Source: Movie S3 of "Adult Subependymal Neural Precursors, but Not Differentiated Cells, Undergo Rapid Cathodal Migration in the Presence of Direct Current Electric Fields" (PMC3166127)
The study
The authors grow neurospheres from the periventricular region of adult CD1 mouse brains, plate them in glass chambers coated with poly-L-lysine and Matrigel, and use time-lapse imaging to test whether a direct current electric field affects the behaviour of undifferentiated precursors and of differentiated cells.

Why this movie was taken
It shows undifferentiated precursors, plated for about 17-20 h and kept in EGF, bFGF and heparin, with the field on. No fluorescent marker is described for the live imaging; the picture is greyscale. Single panel. The printed label reads "EF On (250mV/mm)", with a red + at left and a red - at right marking the field's poles (- is the cathode side). Images were taken once per minute; 1 s of video = 15 min real time. No clock or scale bar is visible in the first and last frames; the magnification of this movie is not stated.

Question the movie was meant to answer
What do individual precursor cells do, in shape, protrusions and position, while the field is on?

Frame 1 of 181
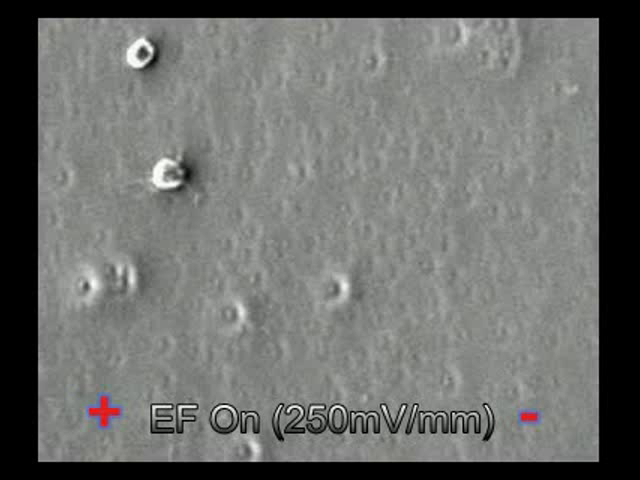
These are adult neural precursors, the stem and progenitor cells of the periventricular region, which have probably crawled out of neurospheres plated whole on the Matrigel (a sister study describes this outgrowth over 17-20 h [PMC4413998]) and are held undifferentiated by EGF, bFGF and heparin. On Matrigel, whose laminin and collagen engage integrins, such a cell normally crawls by pushing out actin-based protrusions, anchoring them and pulling its body after with myosin contraction. Without a directional cue, protrusions can form on any side and the path wanders. Here a steady 250 mV/mm field supplies a possible cue. In other cell types, fields of this size are thought to act at the membrane, by redistributing charged receptors or altering local ion flux, which biases PI3K and Rho-family GTPase signalling and hence actin assembly. The test is whether single precursors polarise and move along the field axis.

At the start, two precursors sit well apart on the anode side of the view, so neither touches a neighbour that could steer it. Both have compact, rounded bodies, tall enough to give strong relief contrast. The upper cell shows no clear process; the lower one has fine processes on several sides, including toward the anode, so it is attached and probing without an obvious front. The faint, shallow rings elsewhere are probably features of the coating rather than spread cells. One frame cannot show movement.

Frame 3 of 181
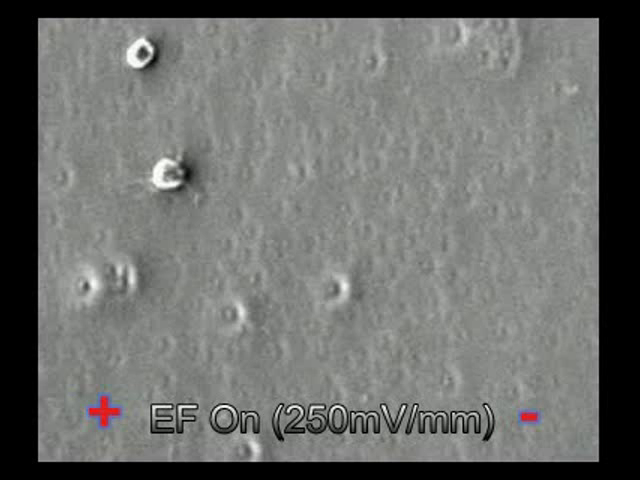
Neither precursor can be judged to have changed yet, because these opening frames repeat one exposure rather than showing later moments. The upper cell is still rounded without a clear process, and the lower one keeps its fine processes, including those toward the anode, but this sameness carries no biological time. It therefore says nothing about whether the cells ignore the field, grip the Matrigel firmly or resist being dragged.

Successive new images in this movie are about 1.5 min apart. In other cells, protrusions can flicker within a minute or two, so the next image could already show a process changing, whereas building a stable front and hauling the body forward usually takes many minutes. To separate crawling from passive drag, the useful signs will be whether the two cells move independently of each other and of the coating, and whether fixed processes precede body movement.

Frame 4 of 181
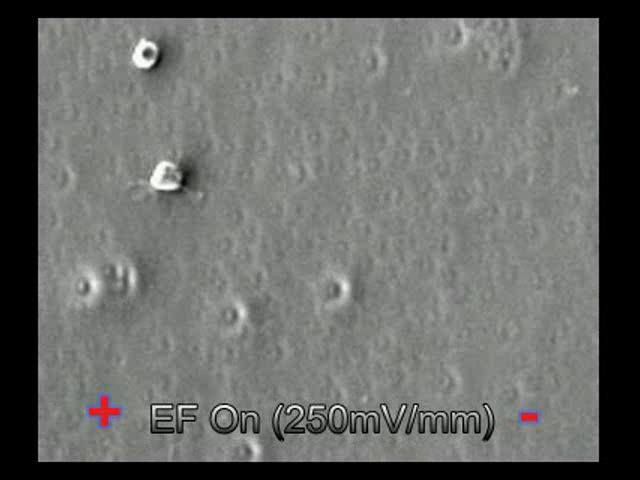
The lower precursor is remodelling its contact with the Matrigel. Its rounded body has become more angular, with a flatter lower edge, and fine processes now reach out from that edge toward both the anode and the cathode, while the short process on its upper side has faded. Probably actin-driven extensions are gripping the substrate on two sides while myosin tension pulls the cortex straight between the anchor points. With processes at both ends and the body edging slightly anodally if anything, this cell has not chosen a cathodal front.

The upper precursor has shifted toward the cathode by a small fraction of its diameter, while the substrate features stay in place, so this is not stage drift. It shows no clear leading process; a thin lamella could be hidden, or a loosely attached cell could be rocking. Because its neighbour did not follow, bulk flow or a uniform electrical drag is an unlikely explanation, but one small step cannot establish directed migration.

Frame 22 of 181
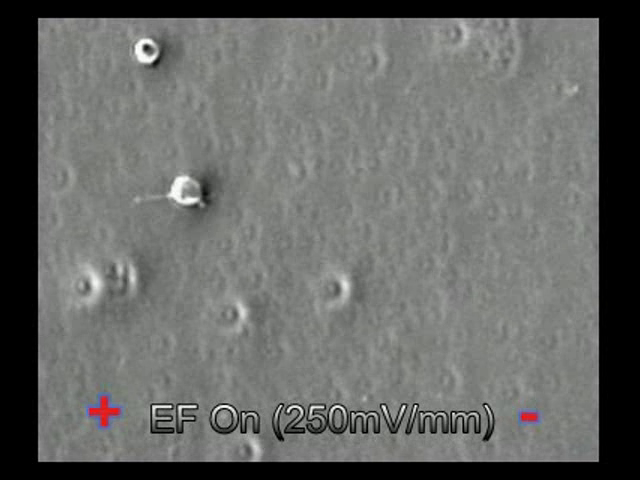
The lower precursor has begun to move, making its anodal side the rear. Its body crept at first, then sped up, ending roughly three-quarters of a cell diameter away, toward the cathode but also well off the field axis. The tips of its anodal processes stayed almost fixed on the Matrigel while the body pulled away, so they are being drawn out as a tether rather than growing. Meanwhile the body closed on its short cathode-side process, as expected if front adhesions hold while myosin pulls the soma forward.

A process on the upper side extended and then disappeared, and the forked anodal attachment reduced to one thin fibre. The fastest movement came as these were lost, so releasing competing anchors probably freed the body.

The upper precursor only wavered in place, so its earlier cathodal shift now looks more like rocking than migration. Being rounded and without processes, it may lack traction. One moving cell fits a cathodal bias, but could still be wandering.

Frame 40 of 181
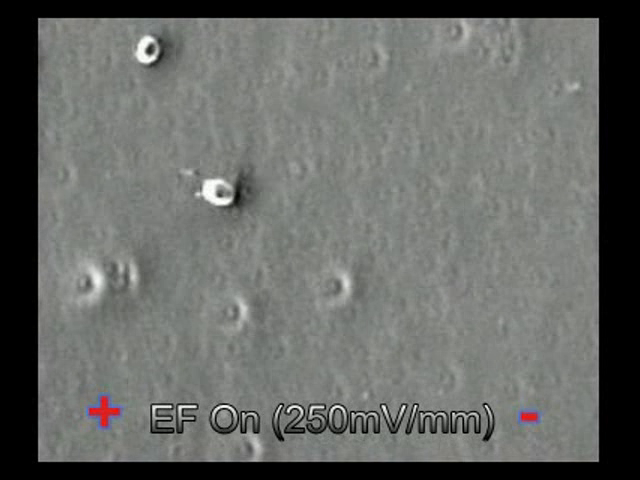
The lower precursor is now crawling almost straight along the field axis toward the cathode, covering about one cell diameter, where its earlier path veered well off axis. For most of the interval its anodal tether kept its tip fixed on the Matrigel and lengthened as the body advanced, turning thin and beaded. The tip then let go and the fibre shortened to a stub within a few frames. The body made its largest step as the last of the tether was drawn in, which supports the idea that rear adhesion limits its speed. Probably tension and integrin turnover broke the anchor. A second fine fibre now trails from the upper rear.

The body has become more oval, with a brief small process at its cathodal side and, at the end, a broader dark fringe there that may be a thin lamella. The upper precursor still only wavers in place, so the field is not moving every cell, and one straighter run is suggestive rather than conclusive.

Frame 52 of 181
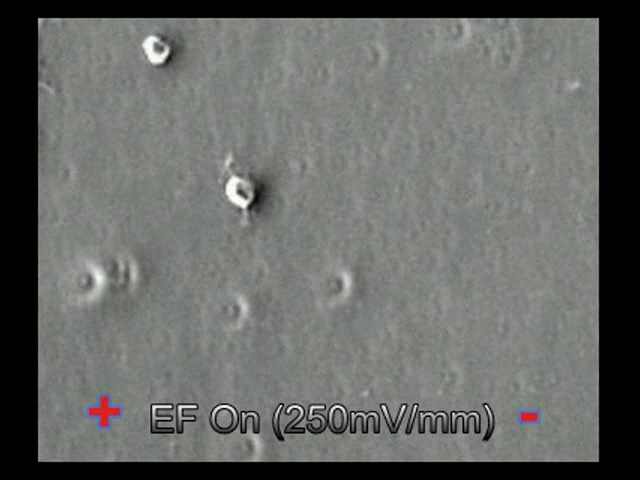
The lower precursor keeps crawling cathodally, almost along the field axis, while replacing its rear attachment with new side contacts. Its body gained about three-quarters of a diameter, mostly in the first half of the interval. The last anodal fibre thinned and then disappeared. A fine process had meanwhile appeared on the lower, cathode-facing side; its tip stayed fixed while the body drew nearly level with it, so it probably served as a forward anchor for myosin-driven pulling. Another process formed on the upper side and now trails slightly, and a short third one came and went. Advance slowed once the opposing side processes were established, and the body now tapers into the lower one, which suggests sideways tension. The field has therefore not confined protrusions to the cathodal side.

The upper precursor has become more angular and shifted cathodally by about a third of its diameter, holding that gain. This weakens the rocking explanation, although no process is visible to show how it gains traction.

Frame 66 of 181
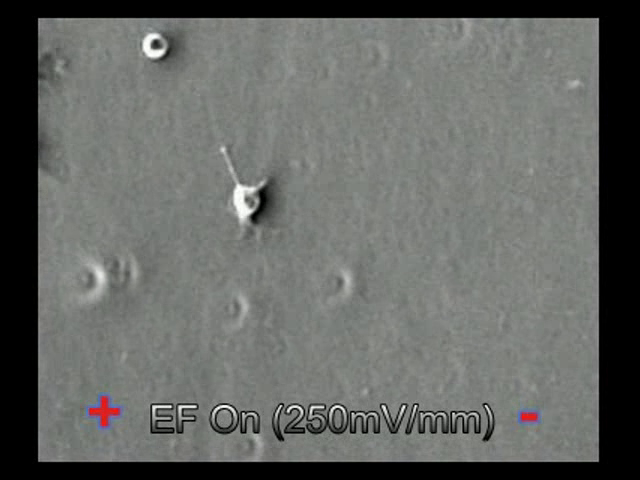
The lower precursor is held between several attachments, so its advance has slowed to about half a body diameter, directed more across the field than along it, with only a small cathodal gain. Its upper process began curled, then straightened as its swollen tip reached farther away from the body. The tip then stayed fixed while the soma moved off, so extension came first and tether-like stretching followed. The tip has stopped at the end of a faint streak that was already in the coating before the process formed; the streak is therefore not part of the cell, though a ridge there might offer good grip.

The body meanwhile shortened and thickened its lower process, which now ends in a broader foot, and a short, pointed process grew on its cathode-facing upper side. Myosin tension between these anchors probably explains the angular soma. The field thus still permits protrusions in several directions.

The upper precursor has rounded up again and slipped slightly back, so its earlier cathodal shift is weak evidence for crawling. Dark, irregular material at the anodal edge may be another cell entering.

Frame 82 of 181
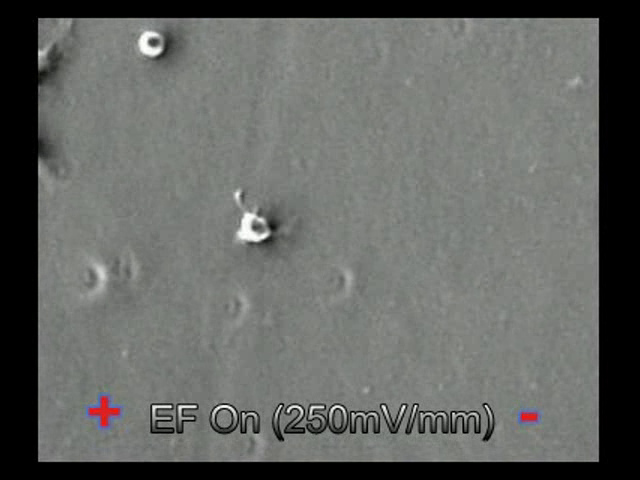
The lower precursor has pulled itself into its lower foot and then freed its rear, moving about one body diameter mostly across the field axis, with only a small cathodal gain. It hardly moved at first, while fine extensions splayed from the foot. It then advanced as its cathode-facing upper process withdrew, so having protruded toward the cathode did not make that side the front. The long upper process kept its swollen tip fixed for most of the interval; then it released and recoiled into a short, curled stub. This again suggests that actomyosin tension builds until rear adhesions fail.

The lower processes are now largely absorbed into the body, and a faint fringe on the cathode side may be a new lamella. With the long side tether released and the lower foot taken in, the cell may be able to turn back toward the field axis, although whether the remaining stub still grips is unclear.

The upper precursor drifted slightly anodally and remains without processes, so it still shows no directed crawling. Material at the anodal edge has come farther into view as a curved outline, making an entering cell or cluster more likely.

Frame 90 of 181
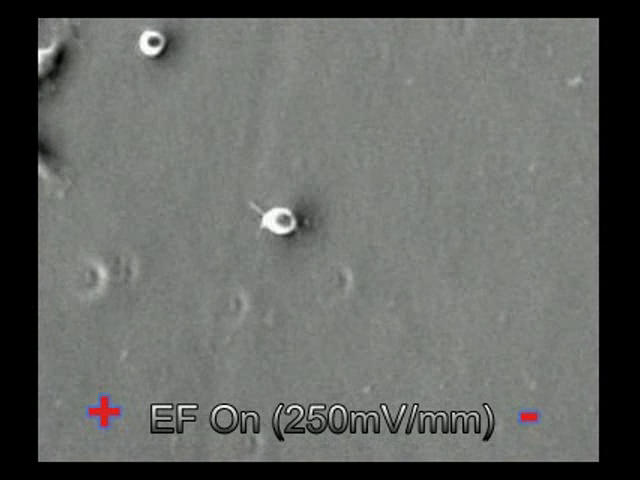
The lower precursor has turned back onto the field axis, making its cathodal side the front. It gains about three-quarters of a body diameter, slightly off axis toward its upper side. It barely moved at first, then covered most of the distance in the last few frames.

The upper process kept its tip fixed while its swelling smoothed out and it became a thin, straight fibre, so the recoiled stub had regained a grip on the Matrigel nearer the body. The lower anodal corner was drawn into a short trailing knob and absorbed, and the upper fibre then let go and shortened. The body began its surge before that final release, so rear detachment probably sustained the advance rather than starting it. A faint fringe and fine extension had already appeared on the cathode side, probably supplying forward traction.

The upper precursor stays rounded and in place. At the anodal edge, changing outlines make entering cells more likely.

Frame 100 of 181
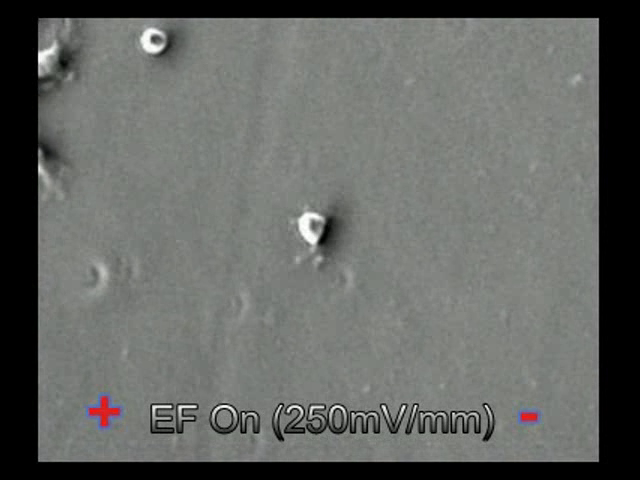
The lower precursor advances about one body diameter toward the cathode, nearly along the field axis, then builds a new adhesion to one side. The largest step, more than half a diameter between two successive images, comes as its upper-rear fibre is drawn in, leaving only short spikes and a fine anodal thread that also shortens. The body passes over the small cathode-side extension seen earlier, which fits forward traction followed by rear release.

A faint, ruffled sheet then spreads from the lower side, probably branched actin pushing out a lamella. It resolves into a short fork with beaded tips, while the soma becomes wedge-shaped and tapers into it, suggesting that the fork has gripped and is bearing tension. So the cell's net movement keeps favouring the cathode even though its strongest new protrusion points across the field.

The upper precursor remains rounded, shifting no more than the substrate. At the anodal edge, short processes now project cathodally, strengthening the reading of entering cells.

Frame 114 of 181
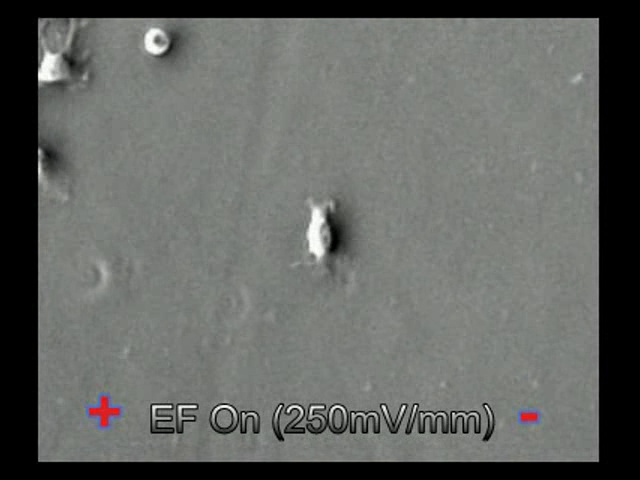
The lower precursor has stretched across the field between opposing adhesions, and its cathodal advance has slowed to roughly a quarter to a third of a body diameter. A fine process first appears on its upper anodal side while the lower fork spreads. A second upper process follows, and the rounded soma then lengthens into a spindle. The upper pair thickens at its base as the body is drawn into a neck, suggesting that both ends grip the Matrigel and bear tension. Pulling across the field probably balances, leaving little net force along it. Some other cell types elongate perpendicular to a field, but one cell adopting this shape briefly could simply reflect where its processes attached.

The upper precursor stays rounded, with only a slight cathodal shift, within its earlier wavering. At the anodal edge, one entering cell has brought a compact body and a looped, possibly membranous outline farther into view, while the cell below it has drawn back its bright process, so entry is uneven.

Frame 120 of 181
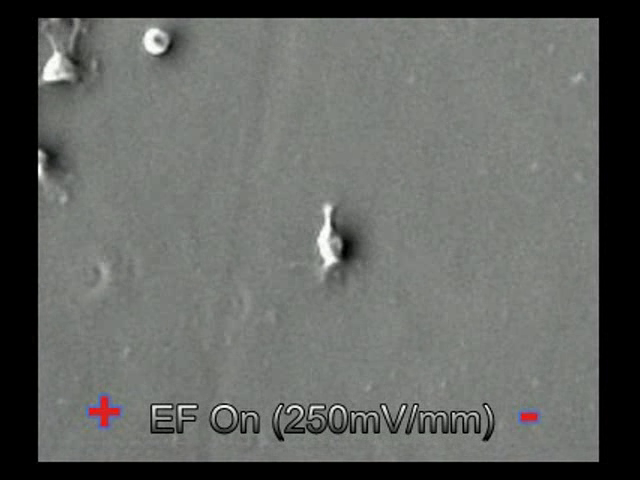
The lower precursor is breaking the stalemate between its opposing adhesions, turning its upper end into the rear. Its soma shifts by roughly half a diameter, diagonally toward the cathode and its own lower side, with most of the movement in the first of two image steps. The paired upper processes narrow into a single stalk; their splayed tips then collapse into a small knob, while the stalk's end stays nearly in place as the body pulls away. The neck is therefore probably being stretched by the advancing soma rather than growing. The lower end now tapers into a faint, spread foot, the likely site of traction, while the fine anodal thread fades. Part of the grip has apparently yielded at the top, but the remaining knob still holds.

The entering cell nearest the upper precursor also edges cathodally, with two processes trailing from its wedge-shaped body, so the looped outline I called possibly membranous was probably these processes. The rounded precursor remains in place.

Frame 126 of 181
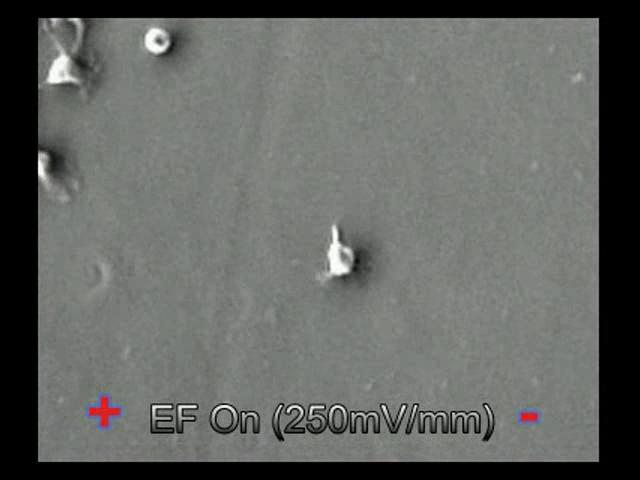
The lower precursor has released its upper anchor, and its soma moves about half a diameter, diagonally toward the cathode and its own lower side. The knob at the stalk's tip disappears and the stalk end then draws back toward the soma, even as the soma moves away from it. The rear grip has therefore failed, and elastic or myosin-driven recoil is probably pulling the process in.

The spindle rounds up as this happens, as expected if opposing anchors had been stretching it; this weakens any case for stable alignment across the field. A small process appears on the cathode-facing side with the first step, then is no longer distinct as the soma nearly reaches its position, so it was probably overrun or absorbed. The lower foot stays nearly fixed and is left on the anodal side, changing from likely traction site to trailing attachment.

The upper entering cell edges cathodally, with fine extensions now clearer on that side and its paired processes still trailing. The rounded precursor stays in place.

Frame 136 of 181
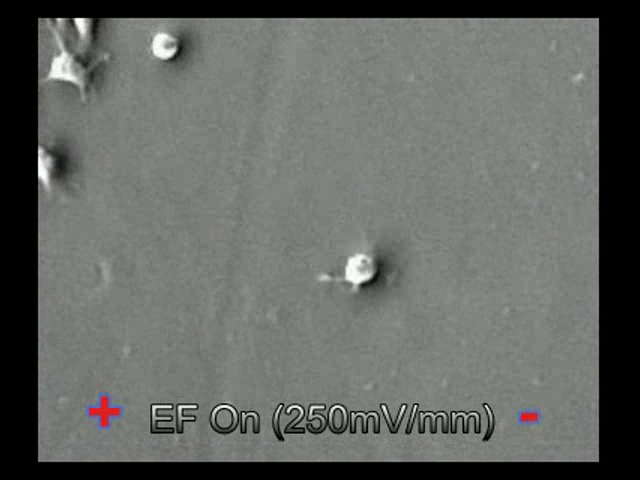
The lower precursor turns its stretched shape into cathodal movement. Its recoiling upper stalk shortens to a point and then merges into the soma, which rounds up and advances about two-thirds of a diameter diagonally, more along the field axis than across it. The old foot keeps its place on the Matrigel while the connection to it is drawn into a thin tether with a swollen tip, confirming that it is now a rear attachment. Faint extensions appear beyond the cathode-facing edge as the stalk shortens, and the soma then closes on them. New forward grip and loss of the upper anchor therefore probably act together.

The upper precursor, still rounded, shifts a little over a quarter of a diameter toward the cathode and its lower side, mostly in the final step, well beyond the substrate's movement. Without a visible process, this could be weak crawling or slipping.

The upper entering cell extends a longer, knob-tipped process cathodally and another from its lower side, although its body barely advances; protrusion here precedes any clear traction.

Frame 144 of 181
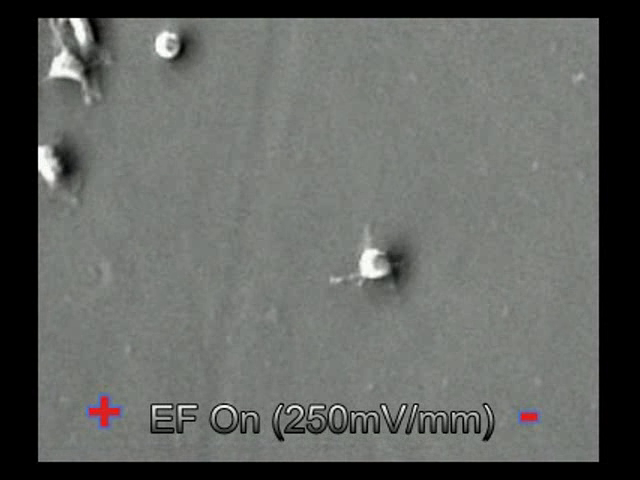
The lower precursor keeps crawling cathodally, gaining about half a diameter with a slight drift toward its upper side. It creeps at first, then takes most of the distance in a late step. The swollen tip of its anodal tether, fixed until then, slides forward in that same step while the tether stays about as long. Its grip has therefore slipped without full recoil, probably because actomyosin tension outpaced the adhesions, again linking advance to rear release. Meanwhile a pointed process rises from a broad base on the upper side, probably driven by actin assembly, so the field still permits protrusion across its axis. An angular dark fringe at the cathode side may be a new lamella.

The upper precursor gains only slightly, too little to show crawling. The upper entering cell's knob-tipped cathodal process has become indistinct while a thicker, forked one develops on its lower side; that earlier extension did not become a lasting front. The entering cell below extends a fine process diagonally toward the cathode.

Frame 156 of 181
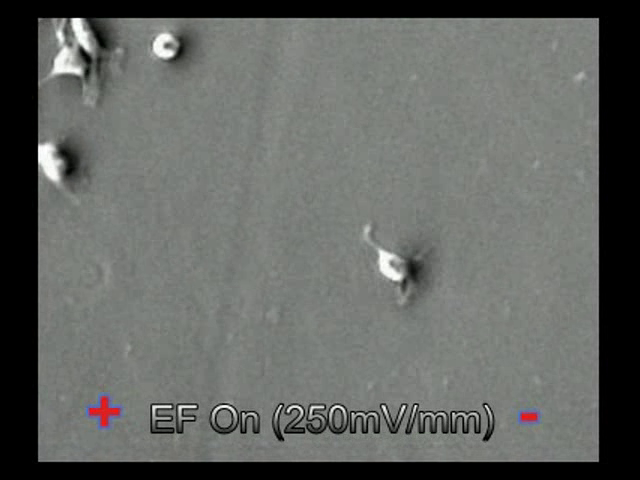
The lower precursor swaps its rear anchor and resumes its cathodal crawl, gaining a little over half a body diameter. The anodal tether is drawn in first, down to a stub, and is later lost, while several fine fingers spread from the lower, cathode-facing side. The body moves little during this phase and makes most of its advance afterward. Rear release was therefore not enough by itself; the new fingers probably had to grip before myosin could pull the soma forward. They gather into one narrower foot as the body tapers toward it, which fits tension on that side.

The upper process, recently a fresh protrusion, keeps its knobbed tip fixed while its base moves off with the soma, so it has become the trailing attachment. Fine extensions beyond the cathode edge may be the next front.

The upper precursor stays rounded and shifts slightly anodally, cancelling its small gain. The upper entering cell's lower process thickens and a faint extension reaches cathodally, but its body barely moves.

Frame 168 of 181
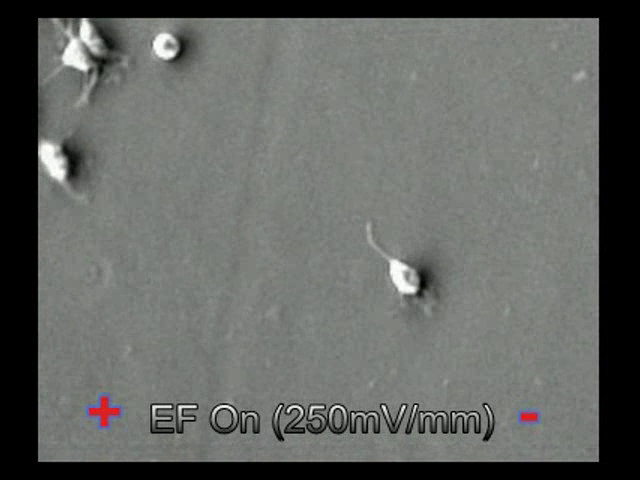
The lower precursor crawls diagonally, pulling its soma about half a diameter toward the cathode and its own lower side, into the foot it had just built. The foot's tip stays nearly fixed as the body closes on it, which fits forward anchorage with myosin-driven pulling. The upper process also keeps its tip in place while its swelling flattens into a thin thread, so it is again being stretched as a tether; here the body advances without rear release. A short process on the upper cathode side comes and goes, while a fine one appears on the lower cathode side and becomes part of a faint, splayed fringe, the likely next front. The soma ends as an oval aligned between tether and fringe, suggesting tension along that line.

The rounded precursor stays put. The upper entering cell edges cathodally and away from its lower process, which thins. One of the "paired processes" behind it now looks more like a second cell body. The cell below slightly lengthens its diagonal process without advancing.

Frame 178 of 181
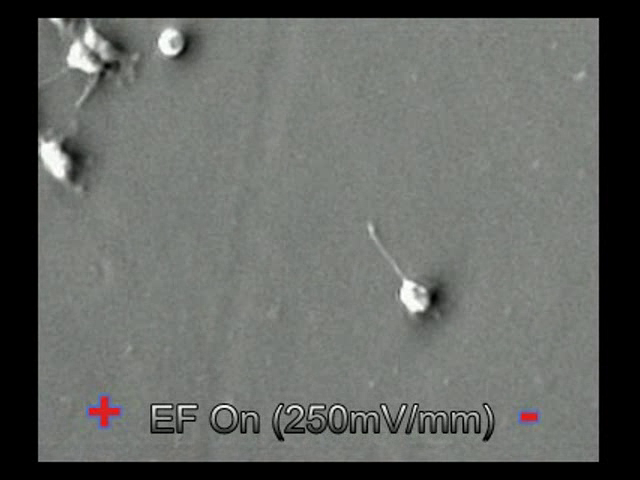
The lower precursor keeps hauling itself onto its newest adhesions, advancing roughly two-thirds of a diameter over three successive image steps, the middle one smaller than the others. The movement is diagonal, more across the field than toward the cathode. Its soma covers most of the splayed fringe, supporting my reading of that fringe as the next front, and ends rounder, with faint extensions beyond its cathode side. The kinked upper tether straightens and lengthens while its tip slips only slightly, so myosin-driven advance is probably loading a rear adhesion that still holds. Again, forward grip permits movement without full rear release. The field appears to bias this cell's net path without dictating each step.

The rounded precursor shifts about a fifth of a diameter cathodally, within its earlier wavering. The upper entering cell and its companion edge cathodally, with faint processes now reaching farther on that side. The cell below withdraws most of its diagonal process without advancing, so that probe never became a lasting front.

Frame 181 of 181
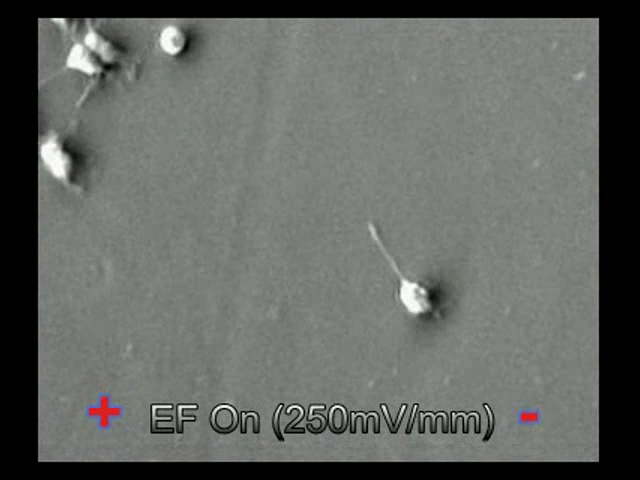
The lower precursor holds its soma in place over this last image step of about 1.5 min, between the anchored upper tether and a small pointed extension that has become slightly clearer on its lower, cathode-facing side. The tether's tip stays put and its base looks a little thicker. Forward grip may still be too weak to resume hauling, but a single step is too short to call this a true pause.

The rounded precursor makes no meaningful advance. The upper entering cell and its companion look more distinct from each other, and the fine extensions on their cathode side sharpen without clear body movement. The cell below again tapers into a short diagonal process, so its probe is being maintained or renewed.

Over the movie, the crawling precursor makes a large net cathodal gain, about eight body diameters in about 90 min, through repeated protrusion, anchorage and rear release, despite sideways detours. That supports a directional bias in this cell, but without a field-off comparison here, one track cannot establish that the field caused it.

